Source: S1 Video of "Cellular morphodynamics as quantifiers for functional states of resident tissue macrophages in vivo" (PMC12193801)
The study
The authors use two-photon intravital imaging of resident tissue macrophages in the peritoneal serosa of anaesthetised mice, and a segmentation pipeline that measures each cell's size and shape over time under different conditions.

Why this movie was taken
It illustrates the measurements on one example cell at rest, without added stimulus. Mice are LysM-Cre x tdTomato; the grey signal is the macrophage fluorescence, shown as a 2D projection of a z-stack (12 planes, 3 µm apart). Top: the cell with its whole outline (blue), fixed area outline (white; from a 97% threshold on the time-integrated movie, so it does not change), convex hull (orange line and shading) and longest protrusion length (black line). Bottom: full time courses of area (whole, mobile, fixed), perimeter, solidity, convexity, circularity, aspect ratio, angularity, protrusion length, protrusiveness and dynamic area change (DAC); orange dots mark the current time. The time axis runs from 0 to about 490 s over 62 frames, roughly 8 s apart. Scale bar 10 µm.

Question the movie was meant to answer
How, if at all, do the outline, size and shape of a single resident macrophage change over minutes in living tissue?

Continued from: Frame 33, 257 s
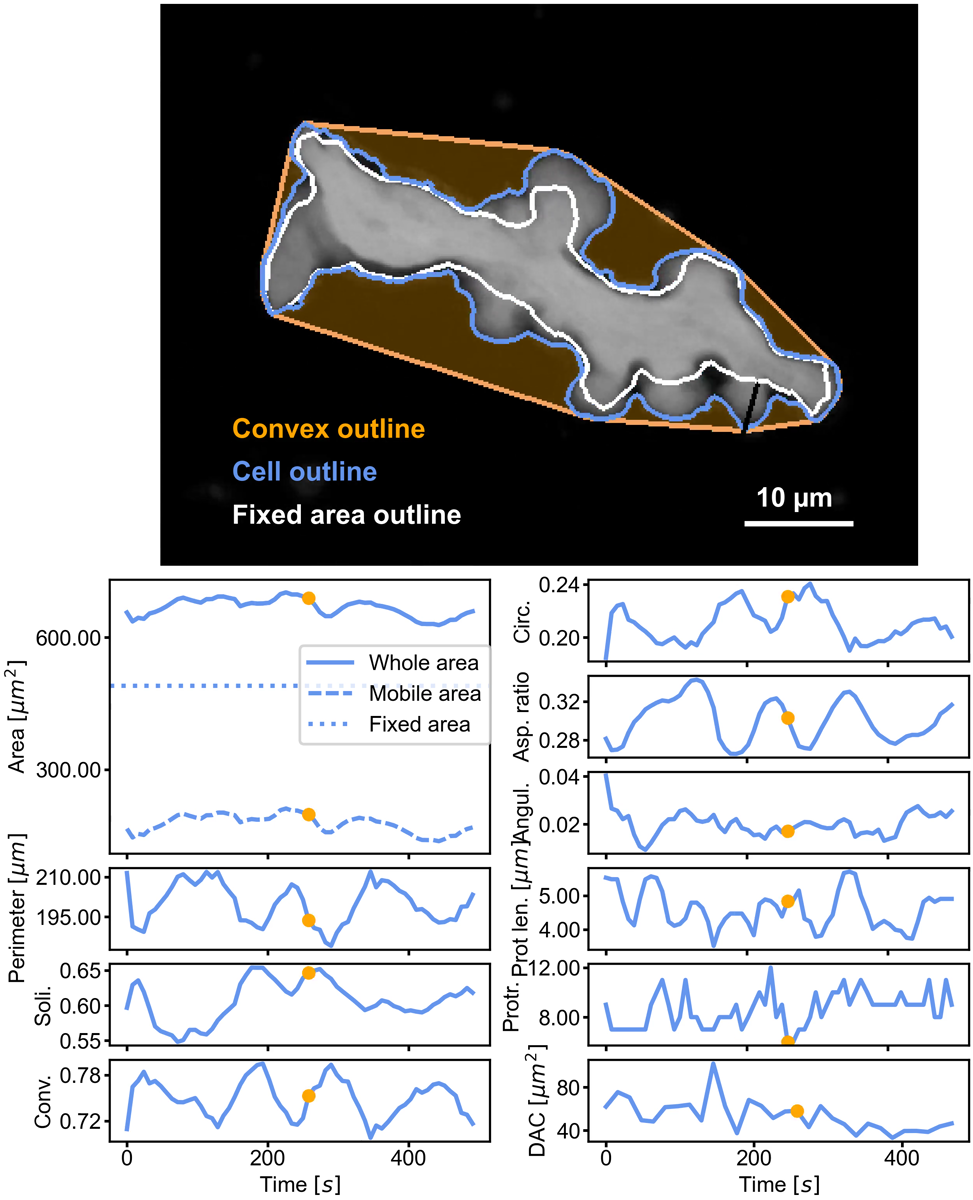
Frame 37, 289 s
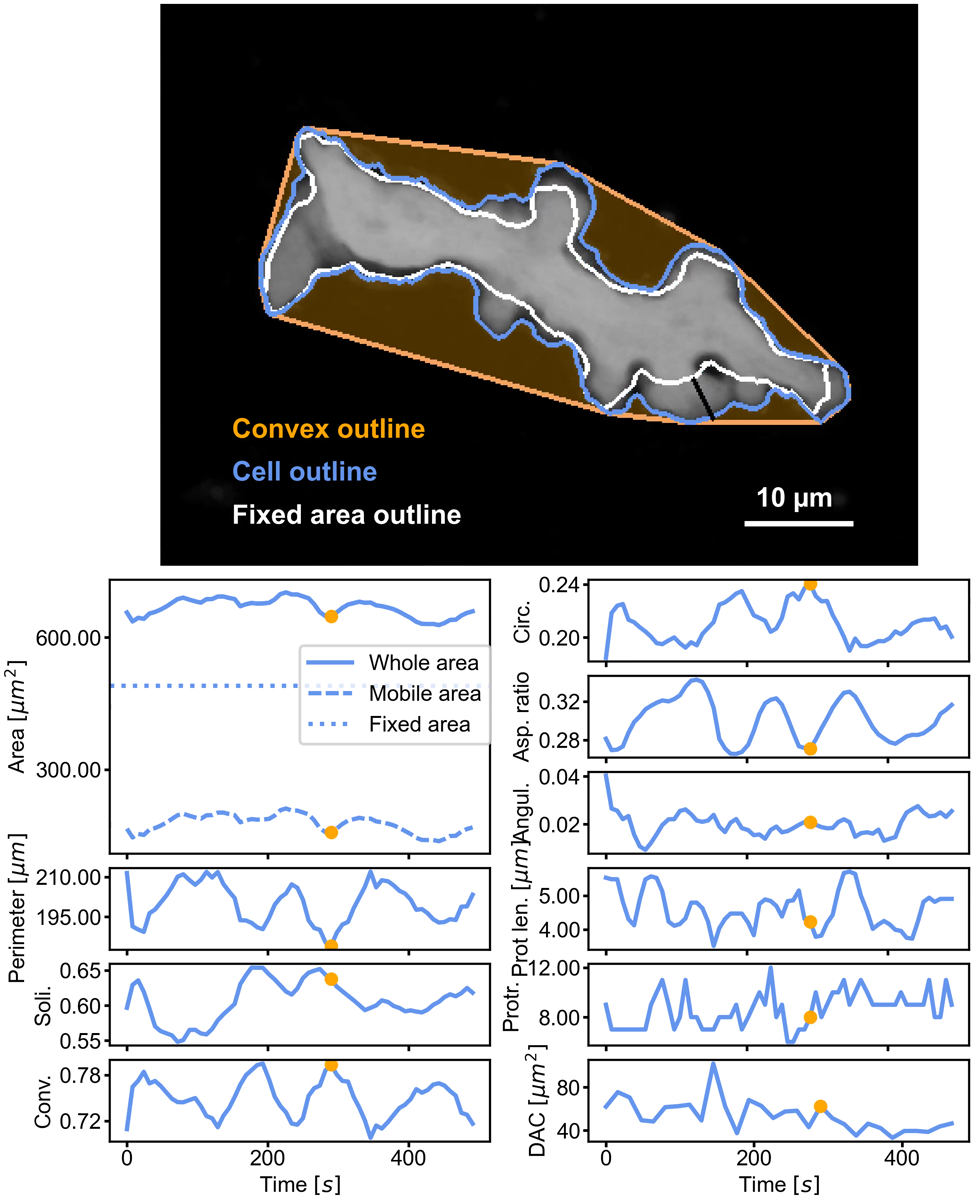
The macrophage pulls in many of its extensions together, so the slow loss of footprint already under way becomes rapid. Area falls by about 40 µm² to roughly 650 µm², essentially all by 281 s, while the body stays put. The mid-flank lobe loses about 1.5 µm at its tip by 273 s and nearly 2 µm along its far flank, the neighbouring lobe draws back nearly 2 µm on its inner side by 273 s, the foot withdraws to its fixed outline, and the concave-flank bulge narrows. Such widespread retreat could reflect raised contractility or reduced actin assembly.

The pointed scallop thins to a spike by 273 s, measuring about 5.2 µm, then vanishes by 281 s; with so little tdTomato, threshold loss remains possible. Its neighbour widens toward the far tip, and the dark patch beside it partly fills with dim tdTomato, favouring real spreading over mere segmentation bridging. The far tip regains nearly 1 µm.

Perimeter falls to about 184 µm and circularity peaks near 0.24: the cell is compact and smooth, but not rounded up.

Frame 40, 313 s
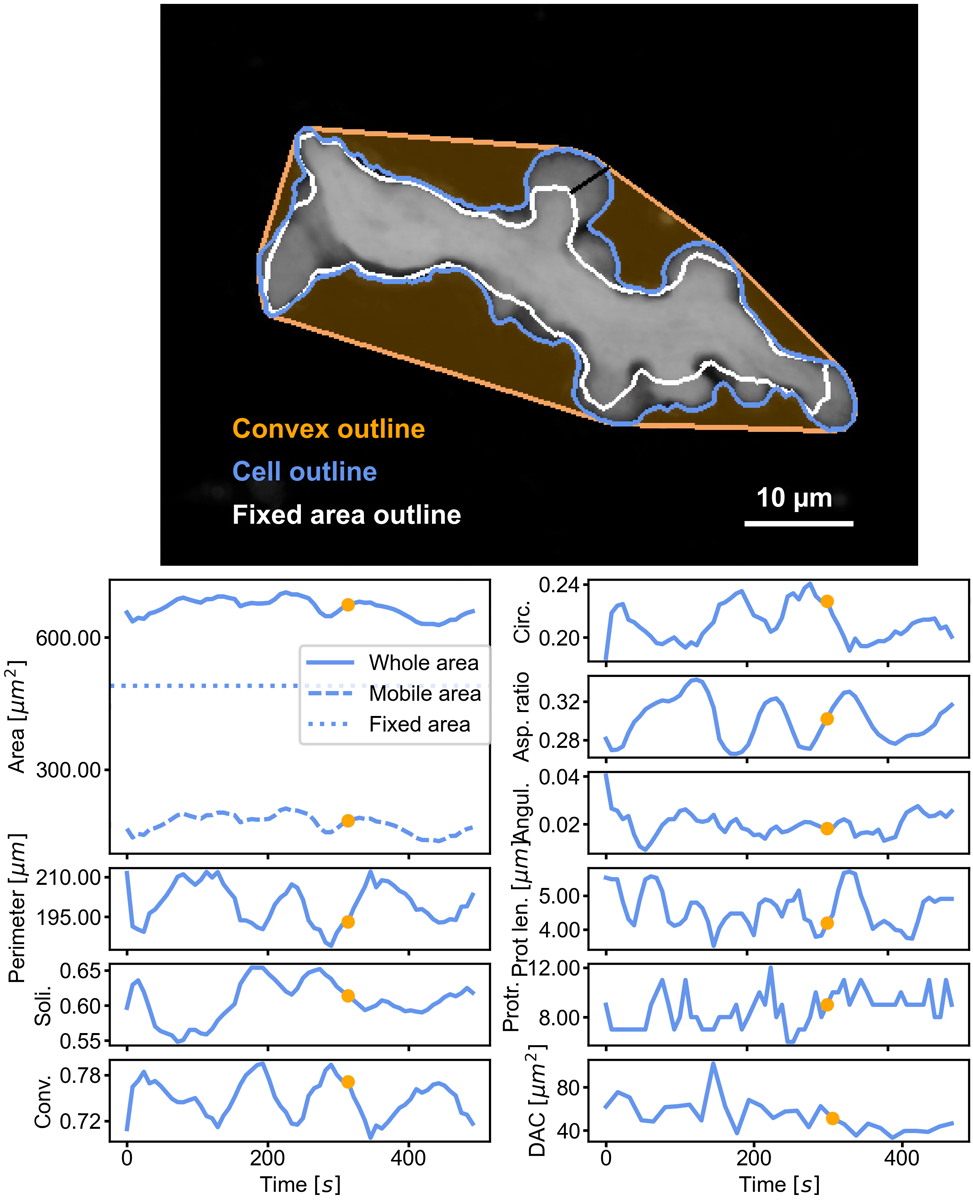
The macrophage ends its retreat and resumes outward growth, shifting its reach back to the mid-flank lobe while the body stays fixed. The lobe's tip climbs about 1.4 µm at a fairly steady pace, while its far flank gains nearly 2 µm, mostly by 305 s. A separate bulge appears at the base of that flank by 297 s, reaches about 2 µm by 305 s and then stalls. Dim tdTomato fills both, so these are probably real protrusions; renewed actin assembly or pressure-driven bulging could produce the rounded fronts.

The foot re-emerges by about 1 µm, as does the far tip. Between them the broad shelf draws back and its cleft reopens, so any spreading there was short-lived, and the older concave-flank bulge shrinks to a shallow ledge. Area recovers to about 675 µm², but solidity slips to about 0.61 as the hull expands. Between 289 and 305 s about 62 µm² of margin is exchanged (DAC), up from about 43 µm² in the preceding 16 s. Recovery therefore comes with faster remodelling, in which growth outweighs the local losses.

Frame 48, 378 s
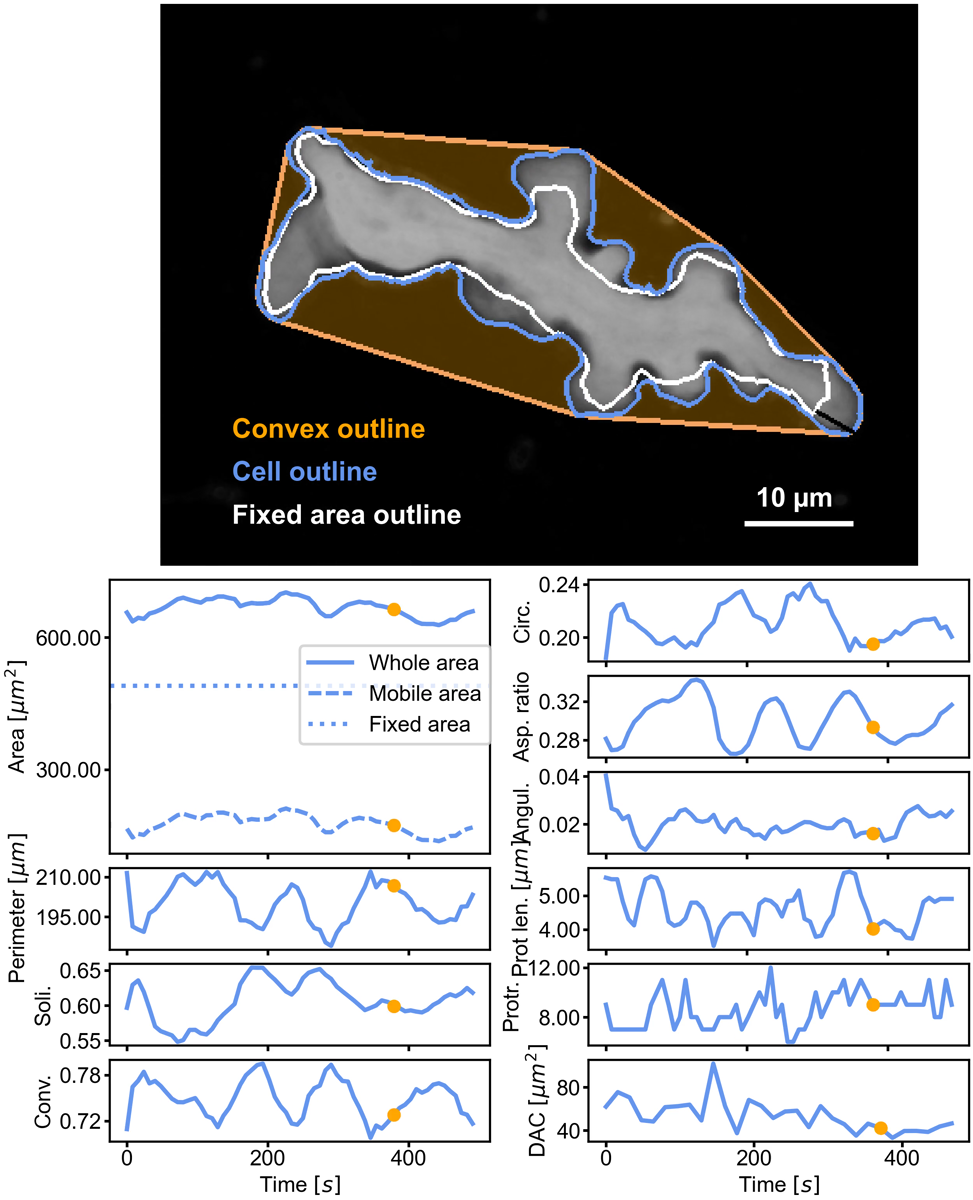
The macrophage completes a cycle of reach and withdrawal at its mid-flank lobe, then shifts expansion to the opposite concave flank, with its body still in place. The lobe's tip climbs about 1.5 µm into a peak by 337 s, bringing the longest protrusion to about 5.7 µm, holds until 353 s, then falls nearly 2 µm. Its far flank narrows while its near side stays spread, leaving a squared head. This grow-pause-withdraw sequence suggests that assembly at the tip stops before contraction or disassembly takes over. The bulge at the lobe's base meanwhile grows about 1.5 µm, mostly between 321 and 337 s, and persists as a separate tdTomato-filled knob behind a deep notch.

As the tip withdraws, the concave-flank bulge re-expands about 1.5-2 µm toward the forked end, mostly between 353 and 370 s. Dim tdTomato fills it, supporting real spreading, perhaps through reuse of freed actin or membrane. The foot, which had broadened by 345 s, slims again, and the far tip draws back about 1 µm before re-advancing by 378 s.

Perimeter peaks near 211 µm at 345 s, mainly through the new notches; a faint spike beside the far tip, present in that frame only and next to haze outside the cell, adds the last few micrometres. Margin exchange stays low, about 36-46 µm² per 16 s after 321 s, so this indentation needs little turnover. Area falls to about 665 µm².

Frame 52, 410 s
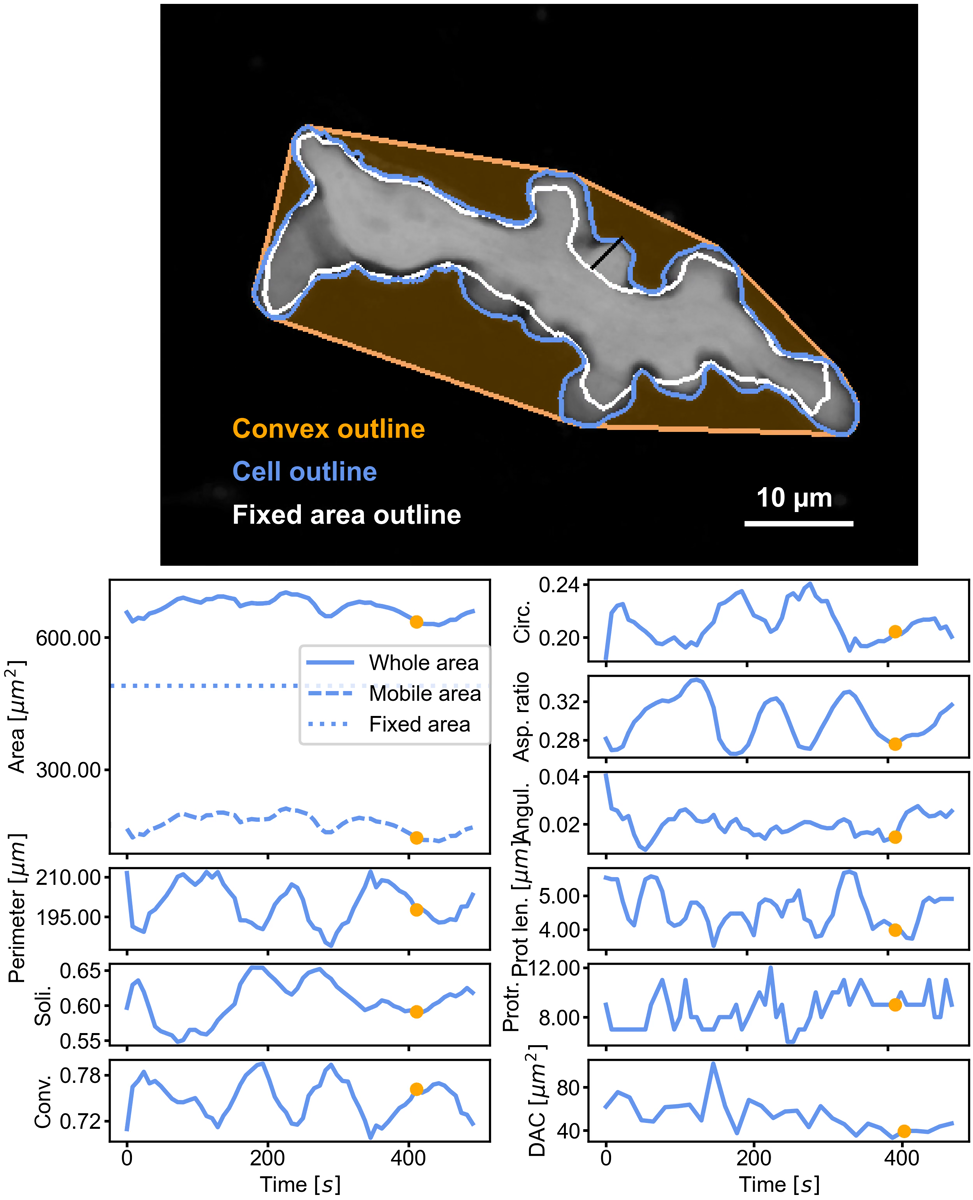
The macrophage retracts most of its mobile margin again, at a measured pace, while the foot still advances; the body stays put. The mid-flank lobe loses about 2 µm from its tip and more than 1 µm from its near side. It does so in fairly even steps (about 4 µm/min) while remaining visibly filled with tdTomato, so this is probably real withdrawal, by contraction or actin disassembly outpacing assembly. The concave-flank bulge gives back roughly half to 1 µm of its recent expansion, and the scallops between the foot and far tip draw in by up to about 1 µm.

The foot instead narrows and lengthens by nearly 1 µm, mostly by 394 s. This mixed response argues against uniform contraction alone and favours local control. The knob at the lobe's base holds its position and carries the longest protrusion (about 4.0 µm) at 410 s.

Area falls to about 636 µm² and perimeter to about 198 µm, while DAC dips to its lowest value, about 34 µm² for 386-402 s: slow, sustained retraction shrinks the cell without a burst of turnover.

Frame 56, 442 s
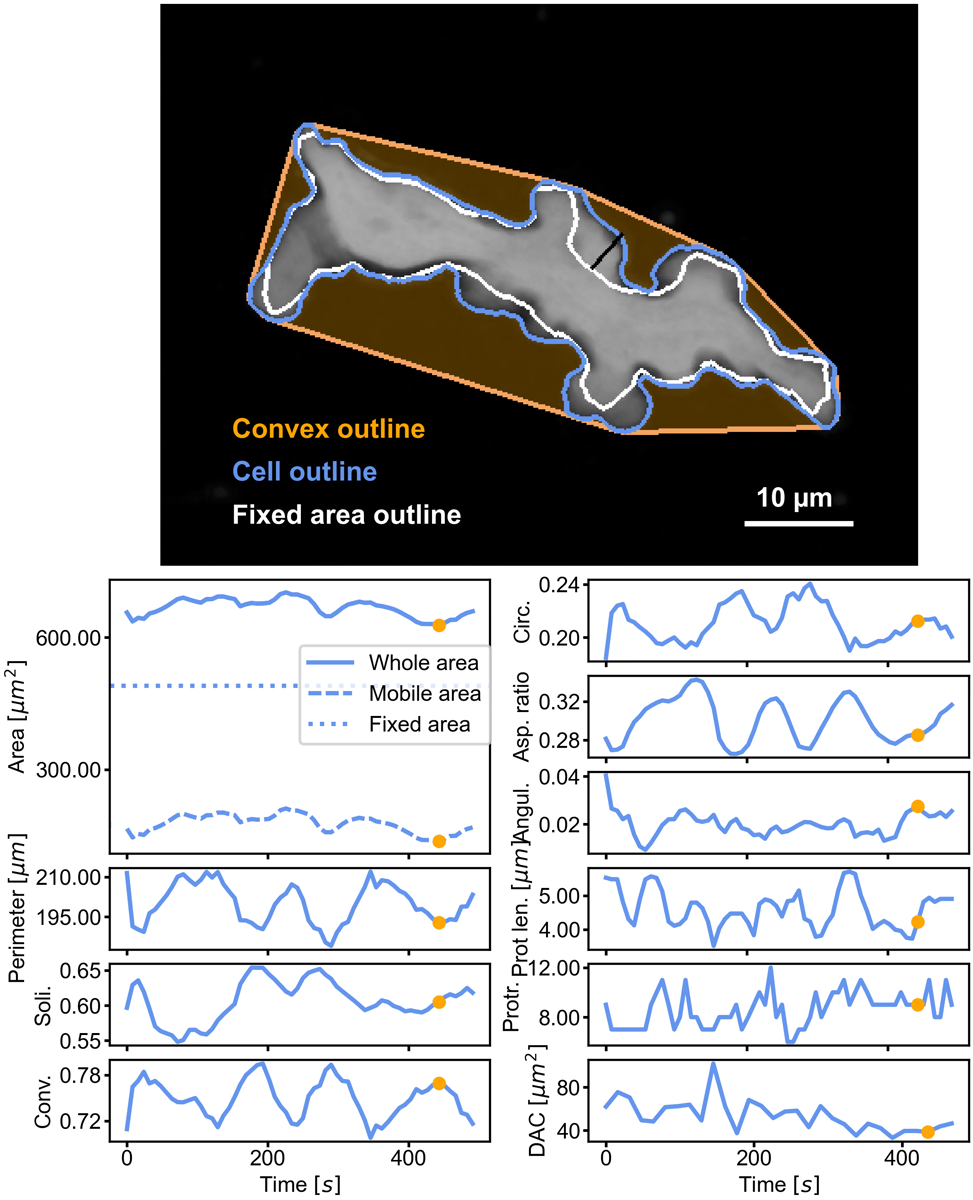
The macrophage's retraction bottoms out: withdrawal moves to the far tip and the scallops beside it, while the foot and mid-flank lobe begin rebuilding nearby margin around a stationary body. The far tip recedes nearly 2 µm in even steps (about 3-4 µm/min) while still holding tdTomato, so this is probably real withdrawal, driven by contraction or by actin disassembly outpacing assembly. The scallops shrink almost to their fixed outline.

The foot sends out a rounded bump toward the far tip, mostly by 426 s, after which its leading edge shifts onto this new side. The dim tdTomato inside supports cytoplasmic entry, by local actin assembly or pressure-driven bulging.

The mid-flank lobe loses under 1 µm at its tip, yet the notch between it and its basal knob fills into a continuous slope. The knob persists and carries the longest protrusion (about 4.2 µm), so it outlasts many earlier bulges.

Area levels near 628 µm², while perimeter falls to about 193 µm and solidity edges up to 0.61. DAC stays near 40 µm², so low turnover still allows local growth.

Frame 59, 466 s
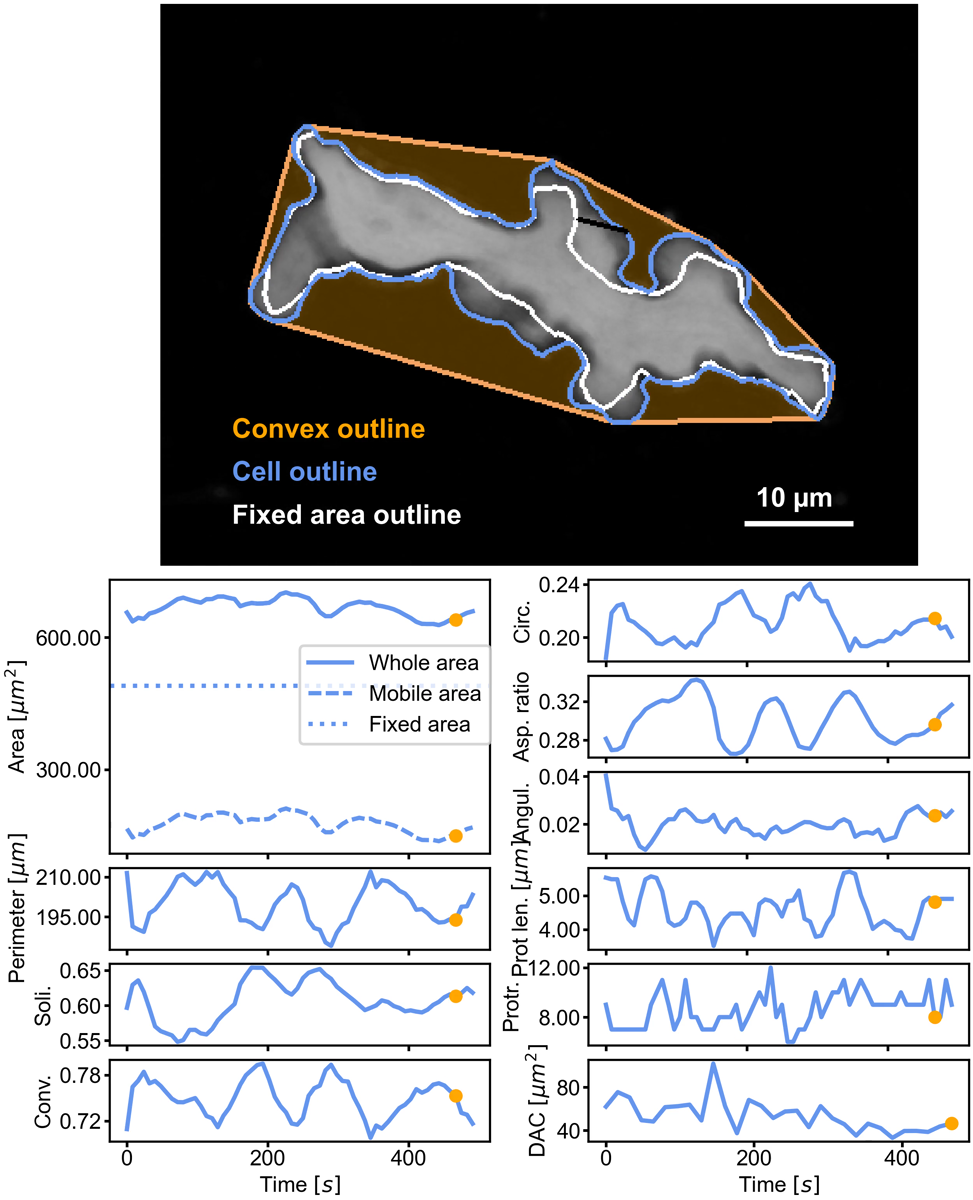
The macrophage leaves its minimum and rebuilds margin mainly around the bay beside the mid-flank lobe, while the body stays put. The basal knob advances first, by under 1 µm at 450 s, then holds. The neighbouring lobe, long near its fixed outline, swells about 2 µm toward the knob across successive frames. The mid-flank lobe's tip gains about 2 µm, mostly in the last 8 s. Dim tdTomato occupies these advances, so they are probably real protrusions; the final tip surge, over 10 µm/min, leaves rapid actin assembly and pressure-driven bulging both possible.

The concave-flank bulge also spreads about 1 µm toward the foot, as the foot slims and draws back about 1 µm, mostly after 458 s. This late exchange may reflect competition for actin or membrane, though that is a guess. The far tip continues its withdrawal by about another 1 µm.

Area rises only to about 641 µm², and margin exchange increases slightly, from about 39 µm² to about 44 µm² between 450 and 466 s (DAC), consistent with gradual recovery. The longest protrusion, still at the knob, reaches about 4.8 µm, partly because its measuring line has rotated.

